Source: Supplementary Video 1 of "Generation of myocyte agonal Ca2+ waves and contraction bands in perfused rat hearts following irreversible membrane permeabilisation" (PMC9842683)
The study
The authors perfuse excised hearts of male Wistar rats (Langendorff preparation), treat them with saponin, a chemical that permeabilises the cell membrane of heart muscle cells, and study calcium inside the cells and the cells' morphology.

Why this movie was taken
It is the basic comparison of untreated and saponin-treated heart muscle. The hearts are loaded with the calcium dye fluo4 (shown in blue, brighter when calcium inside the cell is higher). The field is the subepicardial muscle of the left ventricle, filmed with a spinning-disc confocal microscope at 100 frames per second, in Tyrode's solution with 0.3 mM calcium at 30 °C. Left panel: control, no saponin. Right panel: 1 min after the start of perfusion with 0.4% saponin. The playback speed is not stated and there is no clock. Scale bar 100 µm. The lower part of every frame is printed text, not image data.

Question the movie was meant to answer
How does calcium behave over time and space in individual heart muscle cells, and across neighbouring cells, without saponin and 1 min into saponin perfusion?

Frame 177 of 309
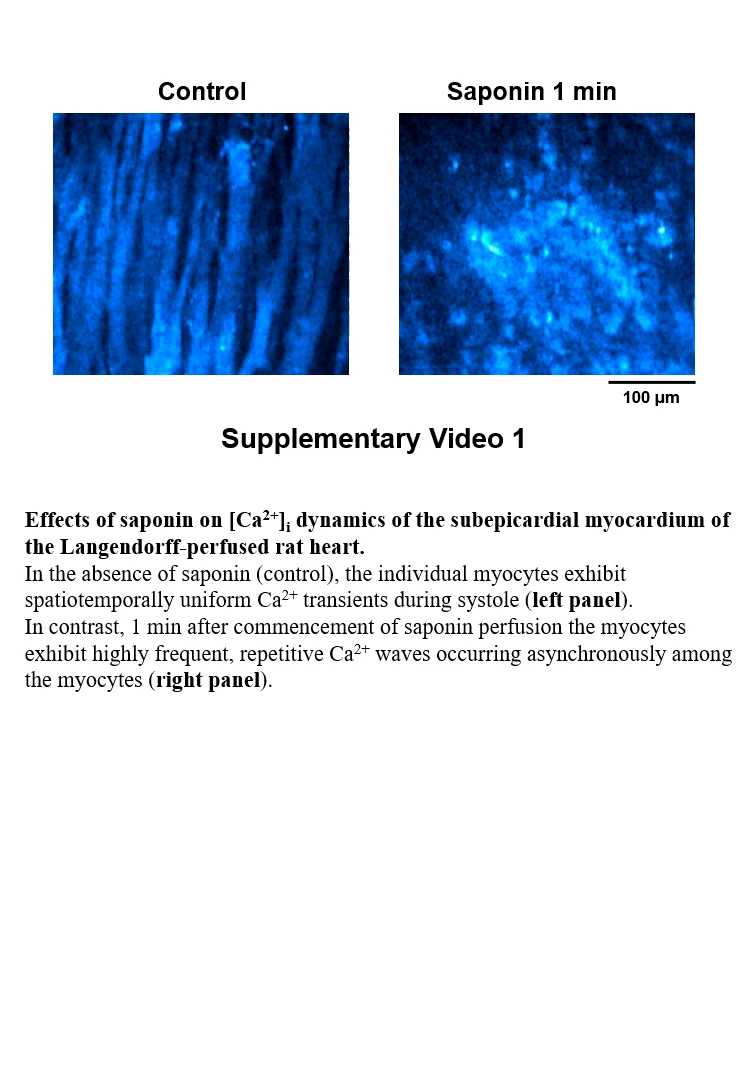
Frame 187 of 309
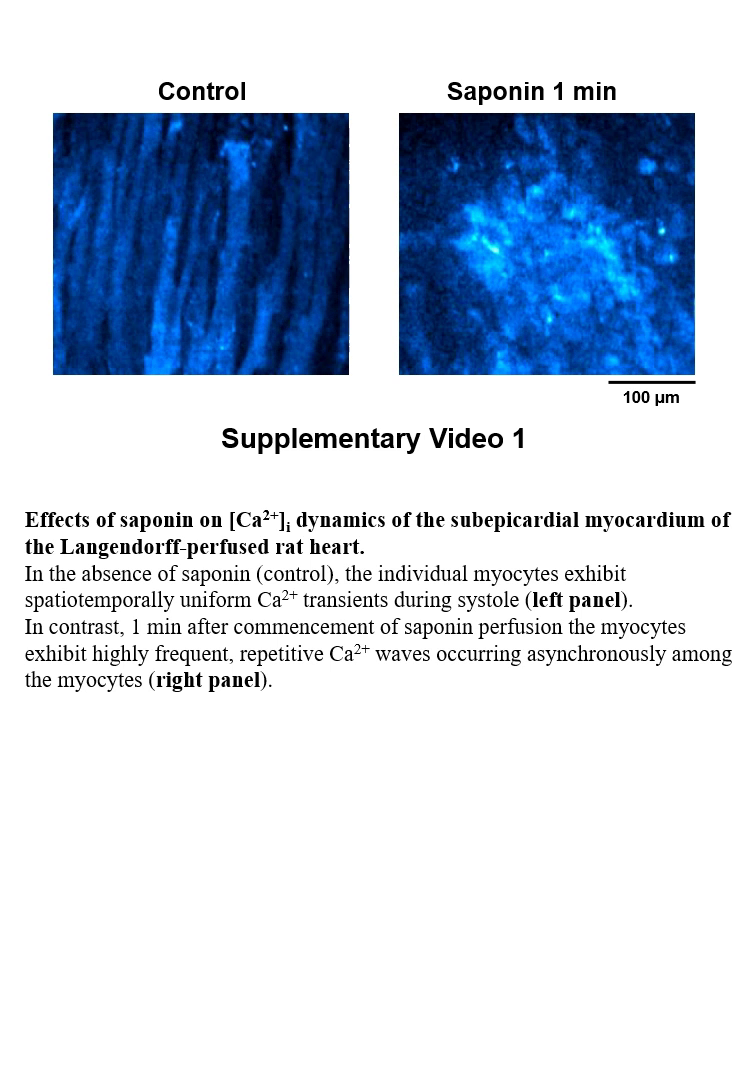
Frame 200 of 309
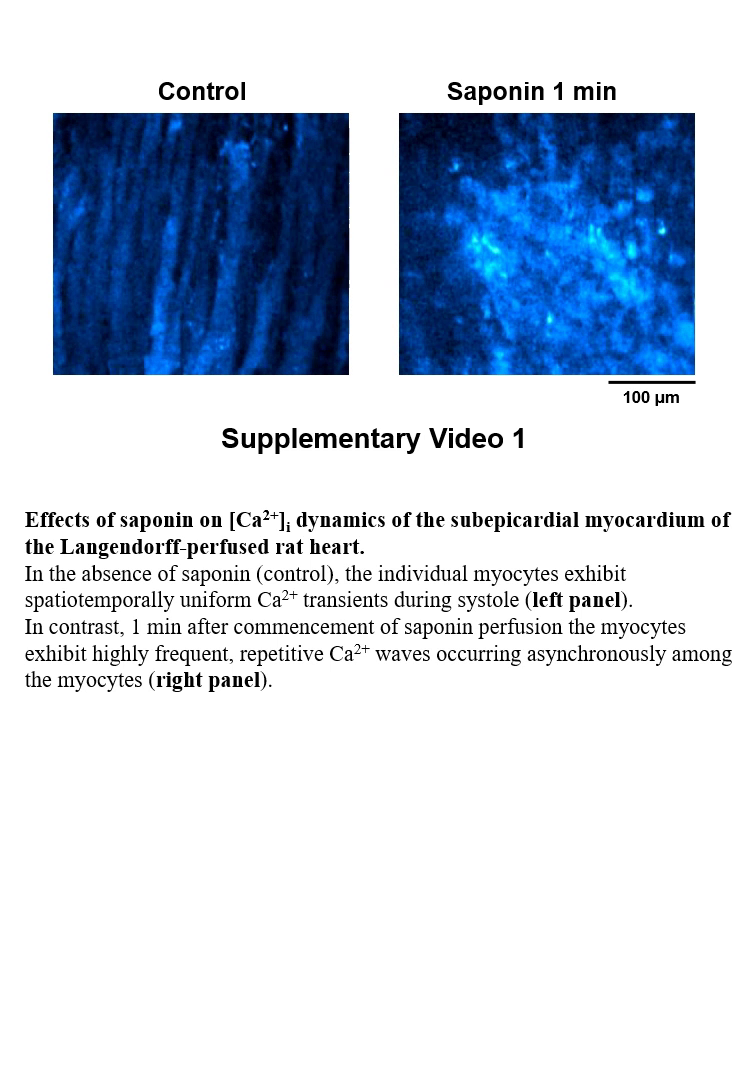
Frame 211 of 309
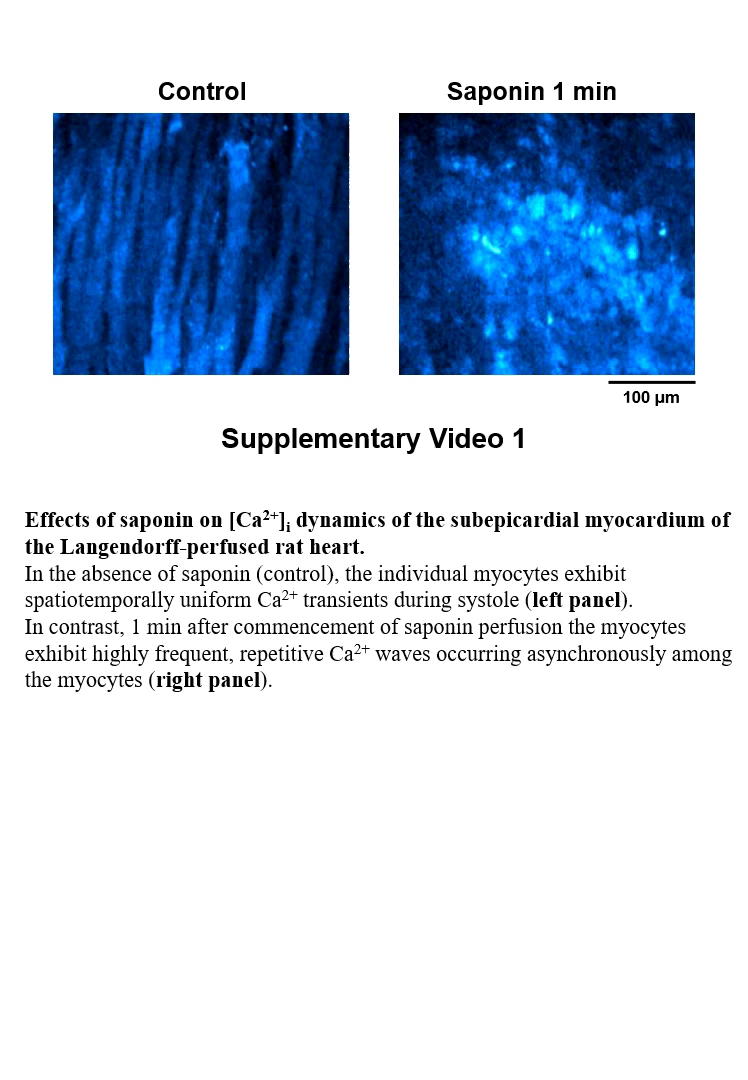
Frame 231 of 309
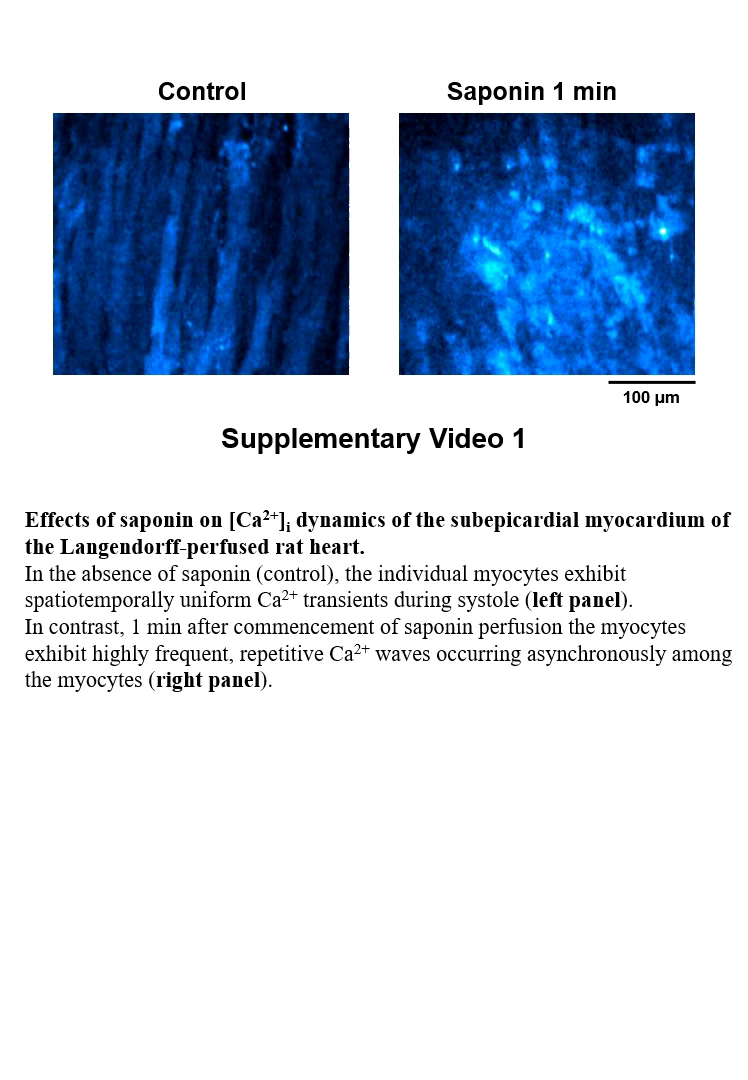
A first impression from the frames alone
One treated region fires almost like a clock, about every 11 frames, beside cells that fire two to nine times more slowly. Seen: flares near frames 169, 180, 191, 202, 213, 224, 234, 246, 257, 267 and 301, nearly evenly spaced. If one movie frame is one 10 ms camera frame, this is about 9 Hz, faster than the control beat of about 30 frames. Known: wave repetition is limited by SR refilling and ryanodine receptor recovery, and random initiation should scatter the intervals. Inference: such regularity at a short interval could come from a calcium wave circulating inside a cell (spiral or re-entrant), a very leaky patch that recharges at a fixed rate, or fast local electrical firing. Overlap of cells at different depths could also inflate the apparent rate.

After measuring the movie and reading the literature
Regular "clock" region is the paper's cell 5
The clock-like spot is one heart muscle cell that sends out a calcium wave about every 0.36 seconds from near its middle; the authors already plot those waves as "cell 5", and the suspected 9-per-second rate came from reading each movie frame as 10 ms when it is about 33 ms.

What cannot be tested comes first: voltage, store calcium and the raw 100 fps recording are unavailable, and my formal test for rotation was inconclusive. The cause of the regularity therefore stays an inference.

The flashing itself is real, in one cell of one movie. At the core I count 14 peaks, 13 intervals of 10.6-11.8 frames, with a coefficient of variation of 0.03 (0.05 with whole-frame timing); unsmoothed pixels give 0.06-0.07 and shuffled traces almost never fall below 0.23. The wider patch is less regular, median 0.17. The panel is frozen for 152 frames and then plays once without splices.

The assumed time scale was wrong. The authors' Figure 1 plots this field against a 1 s bar, and its cell 5 strip has 14 wave tips that match the 14 movie peaks within 23 ms at 32.8 ms per frame. A labelled strip length of 5120 ms in Supplementary Figure 1 fits, as does the control beat. The rhythm is 0.36 s, about 165 waves per minute: not 9 Hz, and equal to the top value the paper plots at one minute.

On my c5 line, 14 of 14 waves are earliest near the middle and later at both ends. The clearer arm runs at 88 um/s, inside the published range; at 10 ms per frame it would be 288. Three measurements go against a clean point source: on a line 6 pixels away only 5 of 14 waves lag at both ends, the lower arm gives 186 um/s, slightly above range, and the phase map grades in from cell 4 below. Overlap with cell 4 would explain these. Cell 4 skipped one beat while cell 5 kept time, which speaks against driving, but that is one event, and their phase relation is no tighter than chance.

Of four neighbours measured, one is 2.9 times slower, two about 1.3 times slower and one about equal, so the contrast was overstated. Electrical firing is unlikely, because ECG deflections are slower and pacing did not alter such waves.

Regular waves recur in the one other movie opened, at 2 min, but slower: 101 of 544 sites, not cells, below CV 0.10.

The likely mechanism, untested, is that an overloaded site fires again once its store and channels recover; a model (PMC3656860) makes this plausible. The source paper plots the cell and reports the wave type, rate and fixed patterns. What remains new is one interval statistic from one cell.

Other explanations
1. Sum of slower cells at different depths. Against: one V-wave train with fairly even amplitude. Simulated three cells with 33-frame period and 19% jitter reach CV <=0.04 in 0.3% of 1000 trials and <=0.06 in 0.5%. Not excluded by CV alone: two 22-frame cells with 5% jitter reach CV <=0.04 in 21%. About 0.03.
2. Circulating wave within the cell. Against: near-fixed origin on the c5 line, 14 of 14. For or unresolved: phase singularities averaged 1.3 per frame in the core area, with up to 59-69 counts in a 5x5 neighbourhood over 135 frames; overlap at margins may create them, but no sham control was run. About 0.05.
3. Electrical driving. Against: ECG deflections in Fig 1 are about 1 s apart against 0.36 s; neighbours differ in rate; waves travel slowly; pacing had no effect in the paper. Voltage at this site untested. About 0.01.
4. Wave arriving from, or driven by, c4. For: the phase map, and similar rates with c5 following c4 by about 4 frames for most of the clip. Against: c4 skipped once (intervals 15-16 frames near 275-290) while c5 stayed on time: 1 event. Phase locking 0.70-0.81 lies inside the simulated range for independent cells. About 0.06.
5. A locally leaky patch that recharges: a version of the best explanation, untested.

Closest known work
Nearest: PMC9842683 (source; opened): same cell, same waves, same rate. Left as new: only the interval CV of one cell.
PMC3656860 (opened at selected passages): theory of spontaneous SR release timing; argues that high SR load puts the cell in a highly excitable limit where timing variation comes from refractory period and first-passage time. Same: a possible reason for regularity. Differs: a model, no saponin or tissue data, and its spread is mainly between cells.
PMC5852542 (opened at selected passages): repetitive calcium waves in isolated rat myocytes under modest overload and acidosis. Differs: no regularity measure in passages read.
PMC4488248 and PMC10130871 (search openings only, not opened): waves in permeabilised myocytes, flecainide pharmacology.

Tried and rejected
Rejected: 10 ms per frame (Fig 1 timing, control beat 30-34 frames against about 1 s, wave speed); frame-skip aliasing (Fig 1 strip has the same wave count).
Disfavoured but not excluded: superposition; c4 driving.
Inconclusive: phase-singularity test (it detects a synthetic rotor but fires often in this overlapping tissue); c4-c5 phase locking (within null).
Not possible here: raw 100 fps pixel traces, voltage, SR calcium.
Literature: a search for intracellular spiral calcium waves returned no matching ventricular report, which is weak evidence only.

